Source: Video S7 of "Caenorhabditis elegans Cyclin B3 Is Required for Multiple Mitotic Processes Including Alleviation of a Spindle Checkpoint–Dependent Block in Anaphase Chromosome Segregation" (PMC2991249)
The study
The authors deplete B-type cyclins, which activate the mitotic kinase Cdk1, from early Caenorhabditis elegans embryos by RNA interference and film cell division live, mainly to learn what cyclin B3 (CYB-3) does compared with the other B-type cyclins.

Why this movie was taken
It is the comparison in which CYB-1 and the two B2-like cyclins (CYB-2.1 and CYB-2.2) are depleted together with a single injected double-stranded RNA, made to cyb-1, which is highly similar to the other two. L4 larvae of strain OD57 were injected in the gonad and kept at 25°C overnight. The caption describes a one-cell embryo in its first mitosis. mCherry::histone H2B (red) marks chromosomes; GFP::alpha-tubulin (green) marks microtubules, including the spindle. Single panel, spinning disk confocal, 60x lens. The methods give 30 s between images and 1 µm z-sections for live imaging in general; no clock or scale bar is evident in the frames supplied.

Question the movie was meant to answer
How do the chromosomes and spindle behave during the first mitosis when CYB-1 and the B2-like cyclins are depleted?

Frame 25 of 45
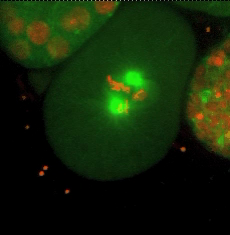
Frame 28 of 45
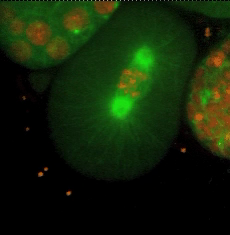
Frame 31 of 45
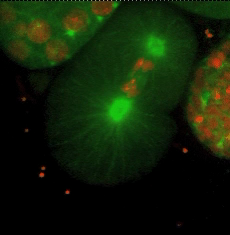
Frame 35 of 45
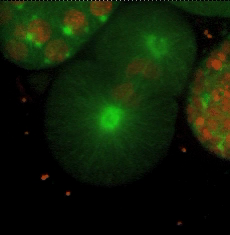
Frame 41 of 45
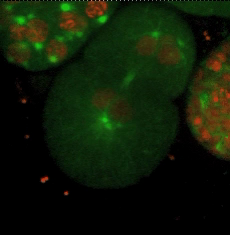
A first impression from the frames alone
Spindle poles pull away from the chromatin, which decondenses while the two groups are still close together. The notes treat anaphase as good separation, but the poles seem to outrun the chromatin. By eye, pole spacing grows by more than a third between frames 29 and 34. The distance between chromatin groups grows far less in absolute terms, so each group falls further behind its centrosome. The H2B turns smooth by frames 33-34 with the groups still near the division plane. The nuclei separate widely only later (frames 37-41), when they travel towards the centrosomes. In normal one-cell embryos, anaphase chromosome movement is thought to come mainly from spindle elongation, with chromatids staying close to the poles. The gap therefore suggests weak kinetochore-pole linkage, drag from bridging chromatin, or early loss of attachment during exit. Swelling centrosomes and depth changes could exaggerate it.

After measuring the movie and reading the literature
Short spindle, not detachment, fits lagging chromosomes
In the one filmed worm embryo lacking cyclins B1 and B2, the poles do pull ahead of the separating chromosomes, but from an unusually short spindle and only to about the normal pole-to-chromosome distance; the chromosome sets end about a quarter closer together than in the control movie, and the cause is untested.

No test of cause was possible here: there is one cyb-1&2 embryo, no kinetochore marker, no z-stack and no replicate. What follows describes 1 of 1 embryo.

The first reader saw centrosomes leaving the chromosomes behind in anaphase. The pixels agree. From frame 29 to 34 pole spacing rises 44% (56 to 81 px), the groups part by only 9 px more, and the chromatin-pole gap grows 43%. Group spacing then sits at 28-29 px through frame 35 as the chromatin fades.

Controls change the meaning. The gap also grows in 3 of 3 comparison movies with normal anaphase, by 9-26%, and 4D tracking in wild type reports chromosomes moving away from their poles in late anaphase (PMC12621997). Decondensation is not early: half the red peak is lost about five frames after groups resolve, against four to five elsewhere.

The starting point differs. Groups resolve here at 48.6 px pole spacing, against 64.7 and 70.0 px in S5 and S32. The poles had closed from 40.6 to 30.4 px. A new check counts partly against my first wording: control S5 also shortens, 48.6 to 39.5 px, but regains 51 px before its groups part, while S32 does not shorten. So shortening is not unique; the deeper minimum and missing recovery are what I see. The gap starts at 17-18 px against 24-27 and ends at 26-27 against 30. In Fig S3A, read by eye, end gaps are about 6.9 and 6.8 µm. Detachment would predict an overshoot, which is absent, although relative to spindle length the gap is slightly large (0.32-0.33 against 0.30).

The groups end about a quarter closer than in S5. A shorter final spindle with near-normal half-spindles can account for most of this. Chromatin also bridges the groups in frames 29-31: mid-gap red is 0.53 of peak, against 0.01-0.04 in 3 of 3 comparison movies. But bridging need not be the cause: bridged smc-4(RNAi) spindles become long and their gap overshoots, unlike here.

The paper says that these chromosomes failed to align yet underwent anaphase, with similar timing. Fig S3A shows the short spindle and close groups without comment; Fig 4D omits this condition; Fig S1 shows sequence identity and CYB-3 depletion only. The nearest known result is PMC12621997; poor congression with bridges is known from PMC8714079. I rate this a new case of a known kind, of modest interest. Pole and group spacing in the seven embryos that the authors timed would settle whether it recurs.

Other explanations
(1) Drag from bridging chromatin. For: bridge seen in 1 of 1 embryo and 0 of 3 normal-anaphase movies; smc-4(RNAi), a strong-bridge case, gives ratio 0.21-0.23. Against: in smc-4 the gap overshoots (37-45 px) and poles reach 96-113 px, whereas here the gap does not overshoot and poles stop near 82 px. Contributor perhaps; as main cause about 15%.
(2) Weak kinetochore-pole linkage or early detachment. For: no metaphase plate; group spacing stalls at f32-35. Against: absolute end gap does not exceed controls. No kinetochore marker, so untested; about 12%.
(3) Ordinary late-anaphase behaviour alone. For: gap grows in 3 of 3 comparison movies and PMC12621997 reports anti-poleward movement in wild type. Against: growth is 43-53% here versus 9-26%. About 13%.
(4) Artefact of depth, swelling or GFP crowding. Tilt leaves collinear ratios unchanged; settings moved distances by about 2 px; pole centroids at f27-29 may be off by 1-3 px. No z-stack to settle it. About 5%.
(5) Premature decondensation. Against: same interval as controls to within a frame.

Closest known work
Nearest: PMC12621997 (opened). Wild-type zygotes: poleward then anti-poleward movement relative to poles, dependent on spindle tension. Same: poles outrun chromatin late. Differs: no cyclin depletion or short start. Left as new: larger gap growth from a short spindle in one cyb-1&2 embryo.
PMC8714079 (opened): blocking likely CDK-1 sites on KNL-2 gives poor congression and clear bridges via less condensin II. Same: unaligned plate with bridges. Differs: no cyclin depletion; no chromatin-pole gap seen in passages read.
PMC5437269 (opened): few kinetochore microtubules reach centrosomes directly; relevant to attachment loss.
PMC13448692 (opened): after ablation poles move while chromatid motion is largely unchanged; later embryonic stages.
PMC2991249 (source, opened). Its reference 30, on these cyclins, did not turn up in search, so an earlier report cannot be excluded.

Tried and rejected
Early decondensation: same interval as controls. Abnormally large absolute end gap: not seen against S5 or Fig S3A. Spindle shortening as unique to this embryo: rejected, S5 shortens too. Bridge drag as the main cause: weakened, smc-4 spindles with bridges are long and overshoot. Green bleed as source of the bridge: rejected. Nuclear travel late as unusual: S9 shows the same trend, ratio 0.41 to 0.48 at f25-27. S8: no anaphase. S5 f23 segmentation in a check failed, discarded. A check S9 values before f13 may mix nearby asters and were not used. Not possible: 3D tracking, kinetochore marker, replicates.

